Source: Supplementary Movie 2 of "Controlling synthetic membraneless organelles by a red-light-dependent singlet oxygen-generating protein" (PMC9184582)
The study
The authors build synthetic membraneless organelles from a recombinant protein, RMR (a tyrosine-rich mussel foot protein domain, Mfp-3, flanked by two disordered RGG domains). RMR is made in E. coli, purified, kept dissolved at 52 °C and forms condensates when brought to 23 °C. They add WSCP, a water-soluble plant protein that binds chlorophyll, and test how it affects the condensates.

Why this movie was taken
It shows condensates in a test solution, not in cells, with WSCP present (5 µM in the methods) at 23 °C. Supplementary Movie 1 is the matching film without WSCP. No red-light treatment is mentioned for this movie. It is a single greyscale panel that looks like transmitted light; the imaging mode is not stated, and no fluorescent marker is described. The round objects are the condensates; they can look darker or brighter than the background, which may depend on focus. Scale bar 1 µm. The frame interval and total duration are not given, and no clock is printed.

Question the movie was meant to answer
How do RMR condensates look and behave over time, alone and near one another, when WSCP is present?

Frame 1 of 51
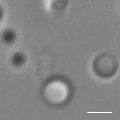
Cooled to 23 °C, the RMR protein has separated into dense, protein-rich droplets suspended in a dilute solution. In related RGG proteins, arginines and tyrosines hold such phases together through many weak, short-lived contacts. The tyrosine-rich Mfp-3 domain probably adds more of these, and warming to 52 °C overcomes them, keeping RMR dissolved. WSCP, a chlorophyll-binding plant protein, is the added variable: it could enter the droplets, coat their surface or stay outside, and this unlabelled view cannot tell which. The test is mechanical. Liquid droplets that touch should drain into one another and round up under surface tension, whereas gel-like or surface-coated droplets could stick or bounce without merging.

At this moment the condensates are already formed and mostly separate. The fully visible ones are close to circular, from roughly half a micrometre to just over one micrometre across, as surface tension would produce, although a rounded gel would look the same. Two small condensates lie near each other with a clear gap, and a faint outline beside the largest is probably another droplet out of focus. Bright and dark interiors probably reflect different heights in the solution, so they do not show different composition. A single frame cannot reveal fluidity or any effect of WSCP.

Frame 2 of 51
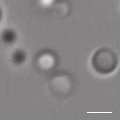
The condensates are being jostled by thermal motion, each along its own path and in depth as well as sideways. One of the two small condensates barely moves and may be resting on or stuck to the glass. Its neighbour shifts by less than 0.1 µm, the isolated one by about 0.15 µm and the largest by roughly 0.3 µm. Such unequal steps argue against simple drift of the whole sample.

The faint outline beside the largest condensate has become a distinct round body, supporting the earlier reading that it was a droplet out of focus. The largest now looks smaller and dimmer, most likely because its height changed; its earlier apparent size was therefore a poor guide to its volume. These two lie side by side with overlapping blurred edges, but no neck or shared outline shows that they are joining. They may be at different heights, so this does not yet show that they resist fusion, or that WSCP affects it.

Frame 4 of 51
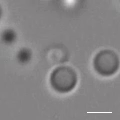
The adjoining pair of condensates remains two separate bodies while Brownian motion carries it through the solution. The larger one regains a sharp, circular outline about 1 µm across, supporting the reading that its smaller, dimmer look came from a change in height. Its partner moves about 0.45 µm, fades and briefly looks smeared before a faint ring returns. Movement through focus, perhaps with motion during the exposure, explains this better than dissolution or deformation.

Both members shift in roughly the same direction, though the partner goes about twice as far, and their centres stay about 1.0 to 1.1 µm apart. They may be weakly attached or just neighbours; two steps cannot decide. No neck forms, so the result is either delayed fusion or a miss at different heights, and nothing yet links it to WSCP.

One small condensate still stays put, strengthening the case that it is held at the glass. Its neighbour moves another 0.2 µm, mostly across the line between them, so their centres stay 0.9 to 1.0 µm apart. Their edges are still separated, so this independent movement shows no sign of a bond.

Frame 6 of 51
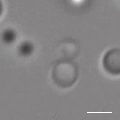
The adjoining condensates stay together without merging, and the smaller one swings around the larger. Their centres remain about 1 µm apart while the line joining them turns by roughly 25 to 30°. Holding that spacing through more Brownian steps favours surface contact or weak sticking over two chance neighbours, although a flat projection cannot rule out different heights.

The larger condensate's upper edge briefly opens where it meets its partner, but a boundary remains between them and its rim then closes again. It stays about 1 µm across, so the gap is better explained by overlapping, defocused edges than by a fusion neck. If they do touch, something is delaying coalescence, perhaps a viscous interior or a resistant surface. WSCP could contribute, but this film alone cannot show that.

The free small condensate moves about 0.3 µm, narrowing the distance to its stationary neighbour without touching it. It looks stretched midway, then round again, which suggests motion during exposure rather than deformation.

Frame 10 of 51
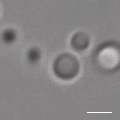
The adjoining condensates close up, then part without fusing, so the earlier case for lasting attachment weakens. Their centres first draw in to about 0.9 µm, roughly the sum of their radii, then separate to about 1.15 µm, with a strip of dilute solution between two complete rims. Both now have similar contrast, so they probably lie at similar heights and the gap is real. Any contact was brief and reversible. They may also have only passed at different heights, in which case fusion was never tested. The larger stays about 1 µm and the smaller is clearly round at about 0.7 µm, with no sign of shared material.

A third large condensate diffuses closer to the pair, and its interior turns bright just before the smaller partner's turns dark. These opposite switches fit independent vertical motion better than refocusing or changes in composition. The free small condensate moves about 0.4 µm from its still-stationary neighbour. None of this isolates an effect of WSCP.

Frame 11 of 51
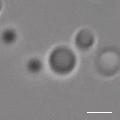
The former pair keeps drifting apart, which supports the idea that any contact between the two condensates was brief and reversible. The larger one moves about 0.27 µm and its partner about 0.2 µm in a different direction, so their centres are now roughly 1.2 µm apart, with dilute solution between them. Both keep their size and nearly circular outlines, with no tether or lasting dent, so there is no sign that they exchanged material or stuck firmly.

The larger condensate now has a new neighbour. The free small condensate moves about 0.4 µm, and their centres close from about 1.4 to 1.15 µm, still leaving a gap, so this is an approach and not yet a test of fusion. The small condensate was elongated along the direction it then moved and is round again, as expected from motion during exposure.

The third large condensate loses its bright interior, probably by changing height, while the stationary one remains in place. WSCP's role is still untested.

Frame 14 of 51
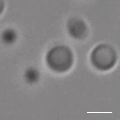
The condensates keep diffusing as separate bodies, and another possible encounter ends without contact. The free small condensate comes within about 1.1 µm of the large one's centre, still leaving roughly 0.3 µm between their edges, then moves away to about 1.3 µm. Fusion was therefore not tested. The former partner also drifts farther off, to about 1.4 µm, with no sign of a tether.

The third large condensate changes from a broad, pale-centred body to a sharp-rimmed disc about 1 µm across within one frame, as expected if it moved vertically into focus. Its upper rim then briefly opens and closes again with no neighbour touching it. This strengthens the earlier reading that the large condensate's open rim was an optical or motion effect, with no fusion neck.

The former partner turns patchy and slightly elongated, probably from defocus and motion during exposure. The stationary condensate still looks held at the glass, and WSCP's contribution remains unresolved.

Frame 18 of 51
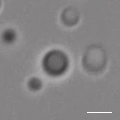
The condensates keep diffusing independently, and no pair has yet come close enough to test fusion. The former partner moves about 0.5 µm farther off, to nearly 1.9 µm from the large condensate's centre, so any attachment between them has clearly ended. The small free condensate and the third large one each edge toward the large one, to about 1.2 and 1.6 µm between centres, but dilute solution still separates every rim.

The third condensate briefly becomes a bright crescent, then shows doubled arcs and ends as a pale, slightly tall outline. No neighbour touches it, so rapid vertical movement blended within an exposure explains this better than deformation or splitting. The former partner nearly vanishes for one frame and returns at about 0.7 µm, which argues against dissolution. Meanwhile the stationary condensate holds its contrast, so the focus probably did not shift. How WSCP affects merging remains open.

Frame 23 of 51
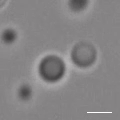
The large condensate has two near-encounters and merges in neither. The small free condensate comes closest, with its centre about 0.9 µm from the large one's and only about 0.1 µm of apparent gap. It is faint and smeared at that moment, so it was probably moving quickly or at another height. Two frames later their centres are about 1.4 µm apart, so nothing holds them together. Direct contact remains unproven, and this is weak evidence about whether the droplets resist fusion.

The third condensate closes in just as the small one does, to about 1.3 µm between centres, then eases back to 1.4 µm. Dilute solution still separates their rims. Its stretched, open outline returns to a complete circle about 1 µm across, which again favours motion and changes in height over deformation.

The former partner diffuses partly out of view and darkens, while the stationary condensate remains in place. No volume exchange is evident, and WSCP's role is still unresolved.

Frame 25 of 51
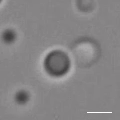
The large condensate diffuses toward the third one, but they probably now lie at different heights, so this approach still does not test fusion. The distance between their centres, still near 1.4 µm in the first of these steps, falls to about 1.25 µm, mostly because the large one moves about 0.3 µm.

The third condensate first shows a doubled upper arc, then a bright interior within a broad, faint rim. The large one returns to a crisp circle about 1 µm across and the stationary one keeps its contrast, so the third probably moved vertically while the focus held. Its apparent growth to about 1.2 µm is therefore better explained by defocus than by added protein. Its rim fades where it meets the large one's halo, but the large one's boundary stays complete, arguing against a neck.

The small free condensate moves off to about 1.9 µm from the large one's centre, with no sign of lasting attachment. WSCP's effect remains unresolved.

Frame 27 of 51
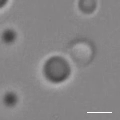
The large condensate and the third one stay close neighbours without fusing, probably because they still lie at different heights. Their centres remain about 1.2 µm apart while the line between them turns by 15 to 20°. That could mean weak attachment, but the earlier pair also turned together and then separated, so three frames cannot distinguish sticking from chance.

The third keeps its bright interior while the large one stays dark and the stationary condensate is unchanged, as expected if the third is still out of the focal plane. The third's rim fades beside the large one's halo, but the large one stays circular and about 1 µm across, so overlapping optics explain this better than a neck.

The free small condensate moves about 0.5 µm, stretching along its path midway and then looking round again, as motion during exposure would produce. Another condensate edges further into view at the corner. Whether WSCP alters fusion remains untested.

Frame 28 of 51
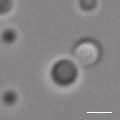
The large condensate and the third one travel side by side for another step without merging, and they are probably not touching. The large one moves about 0.3 µm and the third about 0.2 µm in roughly the same direction. Their centres stay about 1.2 µm apart while the line between them turns slightly, by less than 10°. Shared movement could mean weak sticking, but fluid dragged between close neighbours, or chance, could also produce it.

Earlier notes leaned on a height difference to explain the lack of fusion, but it is not needed: if each droplet is about 1 µm wide, this lateral spacing alone keeps their surfaces apart, and any height difference would only widen the gap. The third's brighter interior and sharper outer rim still fit defocus, while the large one keeps its circular outline.

Both small condensates barely move, so one short step does not prove attachment to the glass. WSCP's effect on fusion remains untested.

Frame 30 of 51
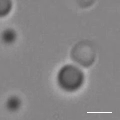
The third condensate has probably moved vertically to nearer the large one's height, giving this pair its most direct encounter so far, still without fusion. Its bright interior turns grey and its apparent width drops from about 1.2 to 1 µm, supporting the earlier view that the extra size was defocus. Their centres, after widening slightly, draw in to about 1.1 µm while the line between them turns by about 20°.

The facing edges now look flattened and parallel, separated by a narrow strip. Soft droplets pressed together across a thin film of dilute solution could look like this, but Brownian forces alone are probably too weak to dent them unless their surface tension is very low or they attract each other. Overlapping halos and blur could also straighten these edges. No neck is visible, and one frame cannot show whether a film is draining or the surfaces resist merging, or whether WSCP matters.

The free small condensate moves about 0.3 µm, so it is not stuck; the stationary one stays put.

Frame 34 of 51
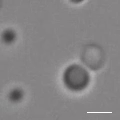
The large condensate and the third one now behave like a weakly attached pair, held at about contact distance without fusing. Their centres stay about 1.1 µm apart through five frames, close to the sum of their radii, while the line between them swings by roughly 20° and then about 10° back. Their spacing changes by only about 0.04 µm per step while they slide around each other by about 0.16 µm. Weak adhesion would do this, but so would the thin layer of solution between close surfaces, which resists being squeezed out or drawn in far more than it resists sliding. The earlier pair also turned together before parting.

The flattened facing edges and the strip between them follow the pair as it turns, so they arise where the two meet and are not a fixed dent. A thin film of dilute solution or overlapping halos would both do this. The third's interior stays pale and its outline blurs again, so a height difference probably remains. No neck forms and the large one stays round, so either fusion is delayed or the surfaces never truly touch; WSCP's role is unresolved.

The free small condensate moves about 0.35 µm, while its stationary counterpart stays put.

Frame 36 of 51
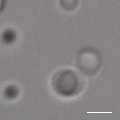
The large condensate and the third one begin to loosen, which weakens the case for adhesion without ruling it out. Their centres move apart from about 1.07 to 1.2 µm as the large one shifts about 0.4 µm and the third about 0.25 µm in a similar direction. The line between them turns back and forth by about 10°. The shared drift could still reflect a weak tether or fluid dragged between neighbours.

Just before this, the large condensate's facing edge again looks straight and its rim pales there, but no neck forms. It then appears to hold a dark core in a wider, paler body. Because the body is stretched along its sideways path, two positions blended in one exposure explain this better than an internal compartment or swelling.

The third's interior brightens, so its height is probably changing. The free small condensate moves about 0.2 µm, the stationary one stays put, and a condensate about 0.7 µm wide, possibly the former partner, drifts further into view. Delayed fusion and WSCP's role remain unresolved.

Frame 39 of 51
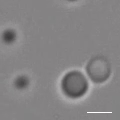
The large condensate and the third one come back together without fusing, so the loosening noted earlier was brief, or partly exaggerated by blur. Their centres close from about 1.25 to 1.15 µm, mostly in one step, mainly because the third moves about 0.5 µm while the large one moves 0.3 µm, and the line between them turns by 10 to 15°. Such a return favours a weak, short-range attraction, though neighbours that diffuse only slightly apart often meet again by chance.

The third loses its bright interior, fades, then regains a sharper rim, so it has probably moved vertically toward the large one's height. Its facing edge straightens again as they close, along an unbroken strip. That repeats what happened at the last close approach, as a thin film of solution or overlapping halos would predict. No neck forms.

The large condensate's dark core is gone by the next frame, supporting motion blur over an internal compartment. The free small condensate travels about 0.55 µm; the stationary one stays put. WSCP's role remains unresolved.

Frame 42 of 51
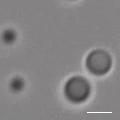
The large condensate and the third one separate as two complete droplets, so any attraction between them is too weak or short-lived to hold them. Their centres stay about 1.2 µm apart for two steps, then part to nearly 1.4 µm as the large one moves about 0.2 µm away while the third steps about 0.1 µm roughly at right angles to it. The line between them turns by about 20°, mostly in the first step.

The third fades, then returns sharp and dark like the large one. Both now measure about 1 µm across and probably lie at similar heights, so the gap of roughly 0.35 µm is likely real. Their facing edges are round again, and the third's edge still looked slightly straight when a gap was already apparent. This favours overlapping halos over pressing surfaces, though soft droplets could also recover their shape. Neither shows a neck, tether or size change, so proven contact, and with it any effect of WSCP on fusion, is still missing.

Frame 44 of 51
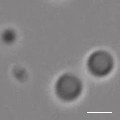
The two large condensates continue to separate, which makes a lasting bond between them unlikely. Their centres move from about 1.4 to 1.5 and then 1.6 µm apart, leaving roughly 0.5 µm of dilute solution between round, complete rims. The one nearer the small condensates does most of the moving, about 0.35 µm, while the other steps out and almost back. Neither changes clearly in size, so there is no sign that they exchanged protein.

The free small condensate moves about 0.4 µm toward its stationary neighbour and fades in two steps, ending patchy and elongated. The stretch does not follow its latest step, so a change in height probably contributes more than simple motion blur. The stationary one stays dark and in place, so a focus shift is unlikely.

If these droplets diffuse freely in a water-like solution, their steps imply only about 15 to 20 milliseconds per frame, so the whole film may cover about a second, or longer if the nearby glass slows them. Missing fusion over such brief encounters would say little about fluidity or WSCP.

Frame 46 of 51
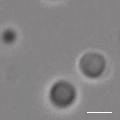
The two large condensates stay apart and drift together without touching, so moving in step is poor evidence that neighbours are stuck. Both first shift about 0.2 µm in nearly the same direction, although roughly 0.6 µm of dilute solution separates their edges. They then diverge slightly, their centres going from about 1.6 to 1.65 µm apart. The free small condensate and the one at the field's edge also move the same general way, so weak flow may add to Brownian motion. The stationary condensate cannot rule this out if it is held at the glass. This weakens the earlier use of shared travel as a hint of a tether.

The free small condensate fades to a barely visible patch, more likely by changing height than by dissolving, since another vanished and returned earlier. The large one farther from the small condensates pales along its upper edge and has an off-centre halo, as height change and motion blur would produce; its width stays about 1 µm. No contact tests fusion here, so WSCP's role remains unresolved.

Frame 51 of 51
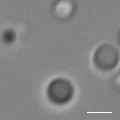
The condensates end the film as separate droplets after a close pass that looks like fusion but probably is not. The faded free small condensate reappears bright, so it had changed height without dissolving. It then diffuses up to its stationary neighbour, their centres only about 0.4 µm apart, with edges overlapping in projection. Their opposite contrast fits different heights. One frame later a faint patch, probably the free one, lies beyond the stationary condensate, which has not visibly grown or moved, so they did not merge.

The two large condensates separate to about 2.3 µm, back and forth and often in different directions, which weakens the suggestion of steady flow. The one farther from the small condensates passes through doubled arcs and a pale swirl before becoming a round disc about 1 µm across again, so the swirl was no lasting deformation.

In this field with WSCP, the condensates stay round and no fusion is seen. Without proven contacts or a time scale, this cannot show that WSCP prevents merging; that needs many encounters compared with the WSCP-free film.

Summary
On cooling to 23 °C, RMR separates into dense, protein-rich condensates in a dilute solution. Weak, short-lived contacts, probably between arginines and tyrosines, should hold them together, and surface tension should keep them round. They are already formed in frame 1, and the film follows their motion for 51 frames. No clock is given, but if they diffuse as spheres in water their steps imply about 15 to 20 milliseconds per frame, so about a second in all. Most condensates, about 0.5 to 1 µm across, diffuse independently sideways and in height, changing contrast without lasting changes in size. One small condensate stays put throughout, probably held at the glass.

The large condensate and its 0.7 µm partner turn together in frames 4–6, then part by frames 10–11. The large condensate and the third one stay close in frames 25–42, with straight-looking facing edges around frames 30–39, then separate to about 2.3 µm by frame 51. The free small condensate passes its stationary neighbour near the end. No fusion, splitting or dissolution is seen. WSCP's location is unknown.

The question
The movie answers this partly. With WSCP present, single condensates look smooth and nearly circular, diffuse freely or stay put, and keep their apparent size when sharply outlined (the large one stays near 1.05 µm in frames 4, 11, 25 and 51). Neighbours approach, sometimes travel or turn together, and then part without merging (frames 4–11 and 25–44); the final overlap in projection also separates. The matching film without WSCP looks different: two touching condensates, each nearly 2 µm wide, open a neck by its second frame and relax from a length-to-width ratio of about 1.8 to 1.2 by its last, so RMR alone behaves as a liquid. That contrast is suggestive only. It compares one fusing pair with a few smaller, drifting neighbours, and neither film has a known frame interval. True contact is never proven here, because condensates may lie at different heights and their halos overlap. The film therefore does not show whether they are liquid or gel-like, or whether WSCP blocks fusion. That needs many counted contacts in both conditions.

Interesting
1. One small condensate stays within about 0.01 µm for nearly all 51 frames while a similar-sized one diffuses. It is probably attached to the glass; adhesion through the mussel-derived domain is a guess. A fixed speck in the optical path would look similar, and two other films of this study share such fixed marks. Move the stage to tell these apart, then compare bare and passivated glass, and RMR lacking Mfp-3.

2. The large and third condensates linger near contact distance in frames 25–42, then part. In frames 30–34 their spacing changes about four times less per step than their sideways sliding. Weak attraction balanced by a surface barrier, perhaps involving WSCP, could explain this, but so could the resistance of the thin layer of solution between them, chance or height differences. In simulations, client proteins that act as surfactants can stop condensates from growing by merging (PMC8316449); whether WSCP does so is unknown. Confidence is low. Push pairs together with optical tweezers across WSCP doses, and locate labelled WSCP.

3. Fully visible condensates keep their apparent sizes, and the two largest match at about 1 µm. This could mean that coarsening is slow or limited by surface charge or WSCP, but the film may last only about a second. Confidence is moderate for the stable size and low for the cause. Track size distributions for hours with and without WSCP, and measure zeta potential.

